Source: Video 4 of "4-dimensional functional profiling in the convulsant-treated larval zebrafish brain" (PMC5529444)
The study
The authors image calcium signals in the brains of living zebrafish larvae, 4 days post fertilisation, exposed to one of four drugs known as convulsants (4-aminopyridine, pentylenetetrazole, pilocarpine, strychnine), and compare neural activity between brain regions. The main data come from light sheet microscopy; wide-field fluorescence was used for range finding.

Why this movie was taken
It is a wide-field example of one treated larva. The supplement's legend gives 1 mM 4-aminopyridine (4AP), a potassium channel blocker; the main text cites the video numbers in a way that may swap 4AP with 5 mM pentylenetetrazole (a GABA-A receptor antagonist), so the drug is not fully certain. The larva (elavl3:GCaMP6s) carries a calcium sensor in neurons throughout the brain, brighter when calcium rises. It is immobilised with tubocurarine and filmed through a 10x objective under constant 490 nm light. Single panel; colours are pseudo-colour for fluorescence intensity, with no colour key in the frames. No clock or scale bar; frame interval not known.

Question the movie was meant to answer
What does neural calcium activity look like across the brain, in space and over time, in a larva given this drug?

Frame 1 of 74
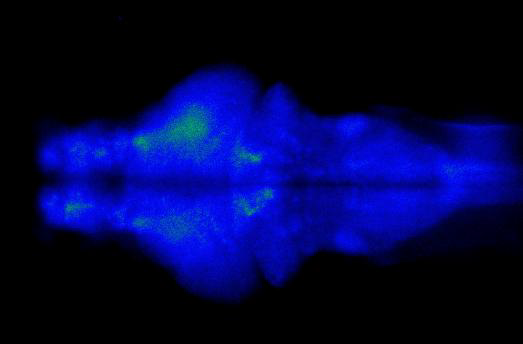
This is the brain of a 4-day zebrafish larva viewed from above, with nearly every neuron carrying GCaMP6s, so the fluorescence reports calcium that enters mainly when neurons fire. From nose to tail come the paired forebrain lobes, the broad optic tecta of the midbrain, which receive the retinal axons, the narrow cerebellum behind them, then the tapering hindbrain leading into the spinal cord. Normally, potassium currents end each spike and GABA and glycine inhibition keep activity local and brief. If the drug is 4AP, blocked potassium channels broaden spikes and increase transmitter release; if it is pentylenetetrazole, GABA-A inhibition weakens. Either could let local firing recruit whole networks. Tubocurarine blocks the neuromuscular junction, so the body stays still whatever the brain does.

At this moment the brain is not in a generalised discharge. Calcium signal is low to moderate almost everywhere, and raised in the central tectum, more on one side, in paired spots at its front edge, near the tectum–cerebellum border, and in small forebrain patches. The hindbrain and cord are dimmer. The tectal asymmetry probably reflects local activity, but one frame cannot separate firing from sensor density, tissue thickness or out-of-focus light.

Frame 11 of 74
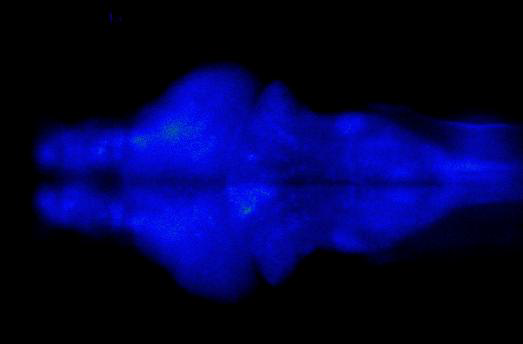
The tecta are firing in brief, local bursts that end without recruiting the whole brain. The tectum that began brighter dims while its partner brightens, and a separate patch lights near its own outer edge. Both then fall quiet, the first flares again at nearly the same site, and by now it has mostly faded. This settles the earlier doubt: sensor density and tissue thickness are fixed, so most of that asymmetry was neural activity.

Groups of tectal neurons probably excite one another until inhibition or synaptic depression stops them, and calcium is then pumped out. In undrugged larvae, tectal assemblies also fire spontaneously, and the 490 nm light may drive the retina, so these bursts need not be drug-induced.

At the tectum–cerebellum border, one side stays active while its partner has largely faded, and the forebrain patches are weaker. The hindbrain and cord show no comparable burst, so the activity remains regional.

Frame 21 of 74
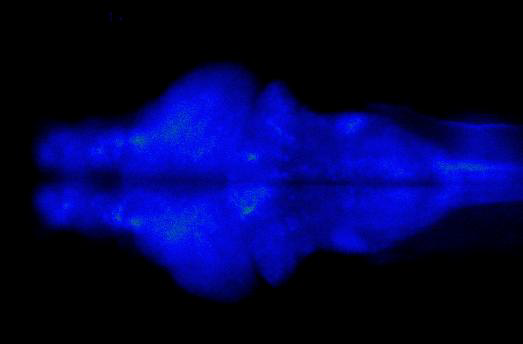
The two tecta now burst sometimes alone and sometimes together, so their coupling stays loose. First one tectum fires by itself and fades. After a brief lull both brighten, with another small patch near one outer edge, and both flare together midway. One side then fades while its partner stays active, and both are active again by now, along with the paired spots at their front edge. Commissural connections or shared input, including light-driven retinal input, could produce the joint bursts; the frames cannot say which.

The active side of the tectum–cerebellum border swells and wanes only roughly with its neighbouring tectum, then a compact spot reappears on the opposite side, so both are now lit. Forebrain patches flare briefly midway.

A modest rise has also reached the back of the brain: a midline strip where hindbrain meets cord and the lateral hindbrain patches on both sides climb gradually, with smaller gains in the medial hindbrain and cerebellum. Descending axons or local premotor neurons are probably becoming more active. Most of the hindbrain stays low, so this is wider regional recruitment, not a generalised discharge.

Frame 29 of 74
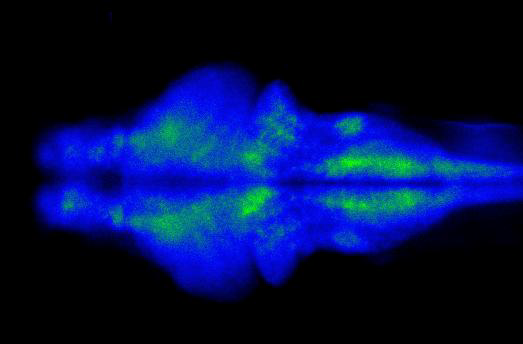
The brain has now produced its first widespread, bilateral discharge. A smaller precursor came early in the interval: the forebrain patches, both tecta and both sides of the tectum–cerebellum border flared together, with a faint hindbrain response, then fell quiet. The tecta and border partly recovered unevenly, and within one frame step the paired medial columns of the hindbrain went from among the dimmest regions to the brightest, along with the border, the cerebellum (patchier and stronger on one side), lateral hindbrain patches and the cord. The outer tectum and most of the forebrain rose much less, so brighter illumination cannot explain this.

The hindbrain columns probably include reticulospinal and premotor neurons, so this may be motor drive that the tubocurarine-blocked muscles cannot express. Drug-strengthened excitation or weakened inhibition would let such linked networks ignite together, although the study's untreated larva also shows a weaker one-frame bilateral flare in the caudal hindbrain, so a single event need not be drug-induced. The earlier hindbrain–cord rise had sunk to a trough two frames before the discharge. One frame before it, the columns and cord recovered and the cerebellum rose above its earlier level while the tecta barely changed. Cerebellum and hindbrain may therefore have led, but the main onset still falls within one frame step.

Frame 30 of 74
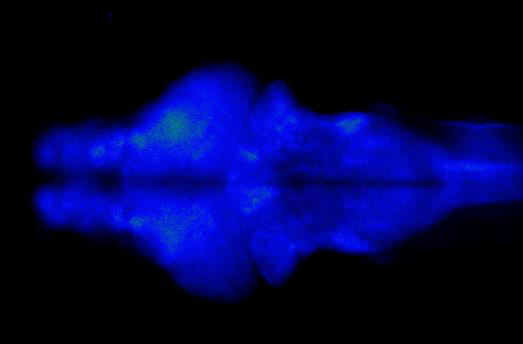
The discharge has ended within one frame step. The medial hindbrain columns, the brightest tissue a frame ago, are back among the dimmest, and the cerebellum and cord have largely faded with them. GCaMP6s typically takes from a fraction of a second to seconds to lose its signal, so these neurons must have all but stopped firing, and the frames are probably spaced at least that far apart. The burst was therefore brief and synchronous, with no sustained phase at this sampling.

The apparent remnants are mostly the pattern that existed before. The lateral hindbrain patches, the cerebellum, a forebrain patch and most of the tectum–cerebellum border return to about their calcium of the frame before the discharge, so the burst added to ongoing regional activity and then came off it. One central tectum stays clearly above its earlier level; its cells may still be firing or may clear calcium more slowly.

Probable brakes are transmitter depletion, calcium-activated potassium currents and remaining inhibition. The low hindbrain calcium argues against prolonged depolarisation there, but the frames cannot identify which brake acted.

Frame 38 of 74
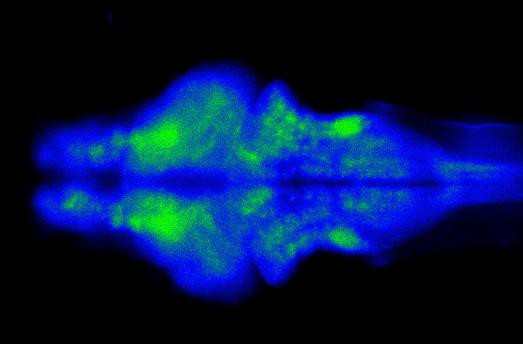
The brain has fired a second widespread, bilateral discharge, this time weighted toward the midbrain. After the first one, the tecta quietened and the medial hindbrain stayed low, as expected if synapses and inhibition were recovering. Local firing continued: a forebrain patch flared briefly, and matching outer patches lit in both tecta together, again suggesting commissural coupling or shared input.

Meanwhile the lateral hindbrain patches stayed active and strengthened on both sides, joined by small clusters at the lateral cerebellum–hindbrain edge. Within one frame step, both tecta, most strongly toward their front, then rose with the border, cerebellum, those lateral patches and, more moderately, the medial hindbrain columns and cord. The front of the medial hindbrain joined about as much as in the first discharge, but the caudal columns, which dominated then, rose clearly less, while the tecta rose more. The network therefore does not recruit the same regions equally each time.

The lateral buildup could mark rising excitability, or even help trigger the discharge, but precedence alone does not show causation, and the onset is again too fast to locate its origin.

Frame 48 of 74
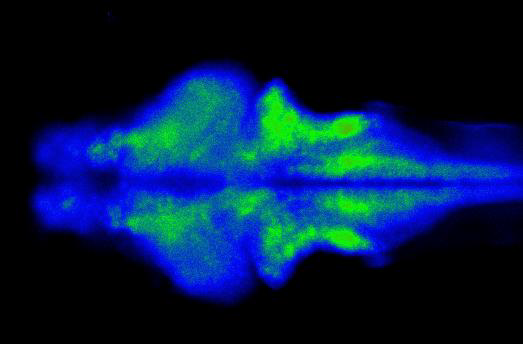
The network has shifted its discharges backward, into the cerebellum and hindbrain, and they now recur before those regions recover fully. After the midbrain-weighted discharge, the tecta, medial hindbrain and cord quietened, but the lateral hindbrain patches kept their calcium at a nearly steady level, together with the strip joining them to the cerebellum. The medial columns rose weakly and fell back. Cerebellum, lateral patches, columns and cord then flared together on both sides within one frame step. They have since flared twice more, strongest one frame ago, and are only partly subsiding now. The first of these flares also lifted the central tecta about as much as the midbrain-weighted discharge did; after it the tecta keep a raised level, and the forebrain remains weaker.

The lateral patches show no buildup just before the first flare, so they look like a site of persistent excitability rather than a proven trigger. They probably include cerebellar granule or octavolateral neurons; caudolateral granule cells send axons to crest cells in the dorsal hindbrain (PMC4599943), and such outputs could help excite premotor cells. The columns' troughs rise from one flare to the next, which suggests firing that never fully stopped, or slow clearance. Probably the drug's excitation is outpacing the brakes here, but three closely spaced flares at uneven strength do not establish a rhythm.

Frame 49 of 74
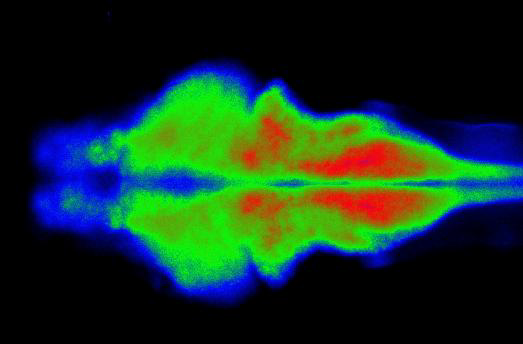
The midbrain, cerebellum and hindbrain have discharged together on both sides, in the broadest recruitment so far. Within one frame step the medial hindbrain columns jump past the lateral patches that had been more active, both tecta light out toward their edges, and the tectum-cerebellum border, cerebellum and cord rise too. The front medial hindbrain and the outer tectum, recruited only modestly in the first two discharges, now both take part strongly. Some of the even glow is scattered wide-field light, but the forebrain stays low apart from small patches, so the discharge is still not brain-wide.

The preceding flares evidently did not exhaust this network. Neurons still partly active, with residual calcium boosting transmitter release and perhaps potassium building up outside cells, probably needed little extra drive to ignite together. Reticulospinal and premotor neurons likely contribute to the strong medial signal. The lateral patches were active beforehand, which fits a triggering role, but the cerebellum and columns were already active too.

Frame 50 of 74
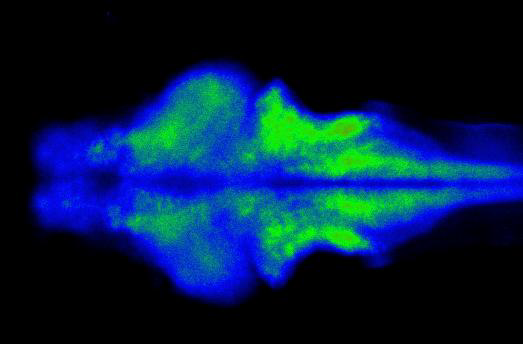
The broad discharge has collapsed within one frame step, but the brain has not returned to quiet: nearly every region falls back to about where it stood just before the discharge. Both central tecta lose their added calcium and keep the moderate signal they already had, the tectum-cerebellum border shrinks to small paired spots, and the cerebellum returns to its previous level, still more active on one side. The medial hindbrain columns fall most steeply and settle slightly above their preceding level, with their middle stretch raised, whereas after the first discharge these columns dropped among the dimmest regions.

The lateral hindbrain patches again match or exceed the medial columns, as before the discharge. This common return to the earlier pattern suggests a brief shared burst riding on activity that continued underneath it. Slow calcium clearance alone would more likely have left the hardest-driven regions brightest. Because the lateral patches and cerebellum were active beforehand, continued firing there is the likelier guess. The brakes thus seem to end the shared burst without silencing this hindbrain–cerebellar activity, which could help start another discharge.

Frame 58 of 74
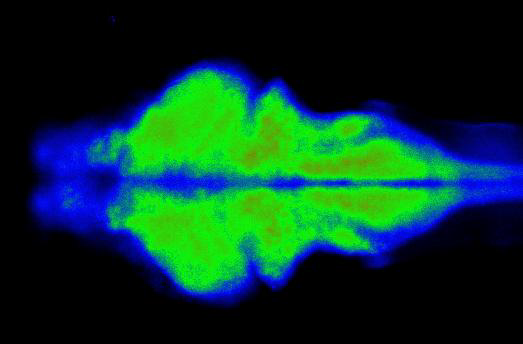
The midbrain, cerebellum and hindbrain have ignited together again, but this time through a visible buildup. First the collapse continued: the medial hindbrain columns faded below their level before the broad discharge, so their raised middle stretch was probably mostly calcium still clearing, while the lateral patches mostly persisted, supporting continued firing there.

The columns, cerebellum and one tectum then partly rebounded, and that tectum dipped again. Both sides of the tectum-cerebellum border strengthened next, with the front medial hindbrain, the same tectum flared from its front, and within one more frame step both tecta lit out to their edges with the medial columns.

The lateral patches barely changed during this final spread, which weakens them as its immediate trigger, although they could supply steady excitation. A sensor ceiling is an unlikely reason, because the patches read higher in the last broad discharge, though scattered light added some of that. The border, front hindbrain and leading tectum are better candidates, probably exciting one another until inhibition failed to contain them. The forebrain stays largely low, and the cord, unlike in the last broad discharge, rises little, so strong hindbrain firing need not recruit it equally.

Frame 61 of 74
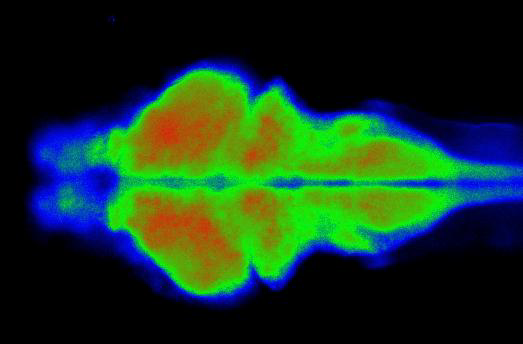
The discharge now outlasts the earlier ones: instead of collapsing after one frame step, the network keeps igniting, and its centre moves forward into the midbrain. The tecta and tectum–cerebellum border first gain modestly while the caudal hindbrain columns dip, so hindbrain firing probably did not drive this growth. In the next step the tecta and border surge on both sides and the columns recover. The border then levels off, fading slightly on one side, while the tecta climb to their strongest signal so far and the caudal columns strengthen, with a small rise in the cord.

This order supports the border and tecta as leading regions. Probably they re-excite one another faster than the brakes can act, although GCaMP6s also sums calcium over repeated bursts, so a rising signal need not mean a rising firing rate. The lateral hindbrain patches gain little, further weakening them as the immediate trigger.

The forebrain, flat while the tecta ignited, starts to rise in the same frame step as this tectal surge and keeps rising into the next. It is still the weakest large region, and some of its gain is probably scattered tectal light, but its recruitment has begun.

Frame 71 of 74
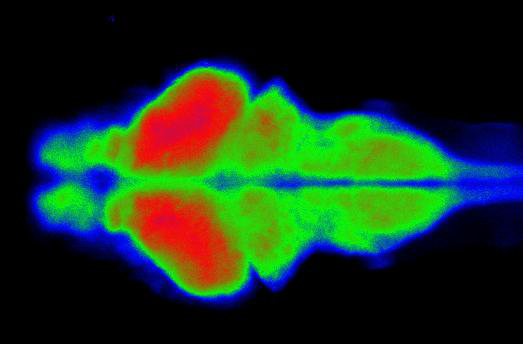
The midbrain has locked into a sustained discharge, and the forebrain's recruitment continues to grow. Both tecta surge early to their highest calcium so far, then hold a plateau with only small dips. Earlier tectal signals fell steeply within one frame step, so this plateau probably needs continued calcium entry, through repetitive firing or prolonged depolarisation; impaired clearance could contribute. The display is not clipped here, but the sensor may be near its own ceiling, hiding changes in firing rate.

The paired areas at the tectal front edge, probably pretectal or thalamic, rise with the tecta. The forebrain lobes lag by about a frame and keep brightening for several frames after the tecta level off. The darker gap between the lobes and the tecta also brightens, so part of the forebrain signal is scattered light, but the gap gains less and levels off sooner. Ascending excitation probably spreads forward. In pentylenetetrazole-treated larvae too, the tectum is the most and the telencephalon the least sensitive region (PMC9139036).

The caudal hindbrain columns instead fall as the tecta surge, then flare, partly subside and flare more weakly, while the cord stays low. Their troughs stay above the peaks of the flares that preceded the broad discharge, so hindbrain brakes work only partially. The tectum–cerebellum border weakens while the tecta persist, so it may have helped ignite this discharge, but increasing border activity is not needed to sustain it.

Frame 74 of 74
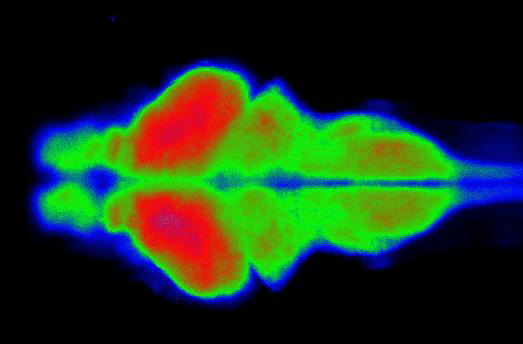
The brain ends the movie with a midbrain held in sustained discharge and a hindbrain whose calcium swings much more widely. Both tecta stay near their highest calcium, with the stronger side changing once, while the caudal medial columns flare together on both sides, fall steeply one frame step later, then partly rebound. Even at the bottom of that fall they remain far above their level at the start of the movie, so hindbrain firing slackens rather than stops. Cerebellum, lateral hindbrain patches and cord rise and fall in time with the columns, and the tecta and forebrain dip slightly in the same frame. The regions therefore still share input or excite each other; what differs is how deeply each one is modulated. Local inhibition, synaptic depression or calcium-activated potassium currents probably interrupt the hindbrain bursts. Sampling is too coarse to give their true rhythm.

The lateral hindbrain patches follow the bursts too and hold only slightly more calcium than the columns at the low point, so their earlier independence is largely lost. The forebrain shows little further gain and the cord responds only weakly, so even prolonged midbrain discharge does not recruit every region equally. Nothing here shows the seizure-like state ending, nor does its pattern identify the drug.

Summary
Neurons excite one another across linked regions, while inhibition, potassium currents and synaptic depression normally keep bursts local and brief. Either candidate drug would weaken one of these brakes. GCaMP6s reports the resulting calcium, but the unknown frame interval means timing can be given only in frames.

Through frame 21, activity was mostly local: the tecta burst sometimes alone and sometimes together, with a modest hindbrain rise. After a small precursor at frame 22, a bilateral discharge ignited at frame 29, strongest in the medial hindbrain, and by frame 30 most regions were back at their preceding levels. A midbrain-weighted discharge followed at frame 38. Cerebellum and hindbrain flared at frames 42, 44 and 47, and a broader discharge at frame 49 fell by frame 50 to the already raised level of frame 48.

By frame 58 midbrain, cerebellum and hindbrain had ignited again, and this time activity kept growing. The tecta reached a high-calcium plateau by about frame 64 that lasted to frame 74, while the forebrain rose from frame 60 and the caudal hindbrain kept swinging between stronger and weaker firing. Probably the brakes failed progressively, most completely in the midbrain.

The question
The movie answers this partly. In this larva, calcium activity progresses from local bursts (frames 1–21) to brief bilateral discharges with varying regional weight (29, 38, 42–49), then to a sustained, midbrain-dominated state (58–74). The tecta hold the highest sustained calcium, cerebellum and hindbrain are strongly recruited but fluctuate, the forebrain joins late, and the cord stays comparatively weak. That pattern is clear at the level of regions.

The study's untreated larva, filmed the same way, shows local forebrain and tectal activity and one brief, weaker bilateral flare in the caudal hindbrain, but no repeated discharges and no sustained state. The early local activity, and perhaps a single brief flare, therefore need not be drug effects, whereas the later progression has no counterpart there. This compares one larva with one other, and equal display scaling is not confirmed. Single cells, depth and true onset order are not resolved, because wide-field light mixes layers and ignition often takes one frame step. The movie cannot identify the drug.

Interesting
First, the tecta hold their plateau while the caudal hindbrain swings widely (frames 64–74). The swings are shared, since the tecta dip slightly in many of the same frames, and hindbrain calcium never returns to its starting level. Regional brakes may differ in strength; the display is not clipped, but sensor saturation could still flatten tectal bursts. I am confident of the difference in depth, less so of its cause. Fast voltage imaging or paired recordings, with and without hindbrain transection, would test it.

Second, the lateral hindbrain patches stay active between discharges (frames 30–58), yet hold steady just before the frame 42 flare and barely change at the frame 58 ignition. They may supply steady excitation rather than trigger discharges; slow calcium clearance could also explain this, while a sensor ceiling is unlikely because they read higher at frame 49. My confidence is moderate to low. Cell-type markers would identify them, and silencing them optogenetically should alter discharge frequency if they matter.

Third, the forebrain stays weak through earlier broad discharges and remains flat as the tecta ignite (frames 57–59). It then rises in the same step as the next tectal surge (frame 60), lagging by about a frame, and climbs on to about frame 69. Ascending spread may require prolonged midbrain output, though scattered tectal light adds to the signal. In pentylenetetrazole-treated larvae the telencephalon is also the least affected region (PMC9139036). My confidence is moderate for the order and low for the route. Fast light-sheet imaging with midbrain–forebrain pathways cut or silenced would test it.

